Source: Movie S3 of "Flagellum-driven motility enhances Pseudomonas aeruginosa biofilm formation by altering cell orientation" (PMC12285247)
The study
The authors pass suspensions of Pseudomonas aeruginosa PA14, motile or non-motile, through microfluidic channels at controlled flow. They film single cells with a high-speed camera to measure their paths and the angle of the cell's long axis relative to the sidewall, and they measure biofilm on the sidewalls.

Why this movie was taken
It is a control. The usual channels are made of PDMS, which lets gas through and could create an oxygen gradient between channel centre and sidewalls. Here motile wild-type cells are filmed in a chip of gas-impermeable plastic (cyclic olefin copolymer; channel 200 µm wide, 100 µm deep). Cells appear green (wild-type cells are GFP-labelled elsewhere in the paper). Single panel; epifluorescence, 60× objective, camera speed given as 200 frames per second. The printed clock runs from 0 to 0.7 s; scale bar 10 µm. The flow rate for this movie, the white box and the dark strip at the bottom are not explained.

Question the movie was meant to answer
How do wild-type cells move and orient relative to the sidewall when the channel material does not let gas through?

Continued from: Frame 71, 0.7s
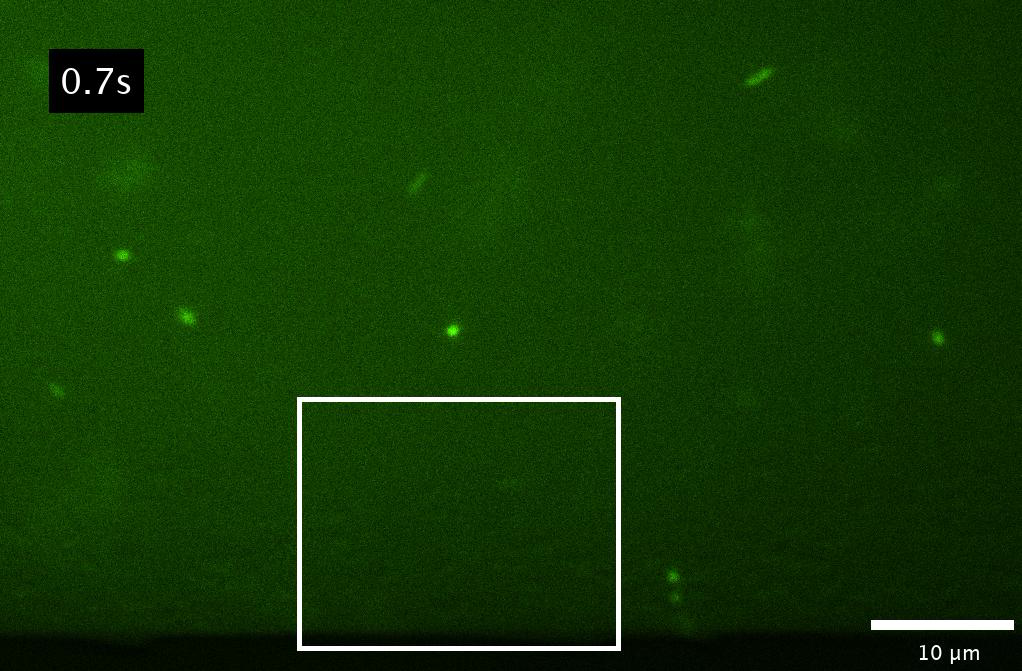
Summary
*Pseudomonas aeruginosa* pushes itself along its long axis with a polar flagellum while flow carries it downstream and shear turns it. Most cells here drift along the sidewall at differing speeds. The brightest rod, about 40 µm out, averages roughly 50 µm/s. Distance from the sidewall predicts speed poorly: cells 28–32 µm out travel at anything from about 13 to 100 µm/s, mostly fastest when out of focus, so depth matters strongly and swimming probably adds to it. One swimmer, about 13 µm from the wall, first stalls and creeps against the current (0.07–0.15 s), then runs upstream (0.19–0.31 s). It turns wallward after 0.31 s, with one brief stall near 0.44 s, and points most directly at the wall at 0.56–0.59 s. It then turns back toward wall-parallel (0.62–0.65 s), slows and fades about 2 µm out at 0.69 s. Its body rocks throughout, while its average axis roughly follows its path. Between 0.19 and 0.56 s it gains about 11 µm upstream and 7 µm wallward. Contact is never visible. Speeds rely on the printed clock; if every frame at the stated 200 per second were shown, they would double.

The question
The movie answers partly. In gas-impermeable plastic, a wild-type cell still swims upstream and across streamlines to within about 2 µm of the sidewall, its axis going from nearly wall-parallel (0.19 s) through oblique (0.41 s) to steep (0.56 s). Oxygen entering through PDMS is therefore not required for such an approach. But cells also cross the other way: two fainter cells near the wall, probably swimming, move away from it (about 6 to 7.7 µm out at 0.11–0.23 s, about 8 to 10 µm out at 0.47–0.59 s). A third, about 9–10 µm out, hardly moves along the wall for over 0.3 s, so it may be balancing swimming against the current or lie in a slow layer. Other cells share no single orientation and mostly keep their distance. One approach cannot establish a population bias. The movie itself contains no PDMS or non-motile comparison, no stated flow rate and no attachment, and oxygen gradients from respiration remain possible.

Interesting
The swimmer turns wallward against the sidewall shear sense (0.31–0.59 s). This could mean flagellar steering, chemotaxis or shear across the depth. I am fairly sure of the turn, unsure of its cause. Three-dimensional tracking of wild-type, chemotaxis-deficient and paralysed-flagellum cells would separate these.

The swimmer's body rocks by about 20° between successive images while its heading persists. The two clearest drifting rods change by only 5–8°, and non-motile cells in the companion movie by 3–5°, so the rocking probably marks flagellar thrust off the body axis. It would blur single-frame orientation measurements. I am confident in the rocking but not its rate, because it reverses at almost every image and 0.01 s sampling may alias it. Faster filming with a labelled flagellum would test it.

The second rod, about 32 µm out, turns both ways: more than 150° against the sidewall shear sense (0–0.26 s), then some 100° or more with it (0.44–0.62 s). Steady sidewall shear cannot do that. Active reorientation is likely, but tilting in the steep shear across the depth can turn a rod either way, and small turns of 10–20° may be thermal: a non-motile cell in the companion movie swings about 40° within 0.1 s while passing end-on. My confidence is moderate. Mapping flow with tracer beads at several depths and filming flagellum-less cells in this same chip would show how much rotation is passive.

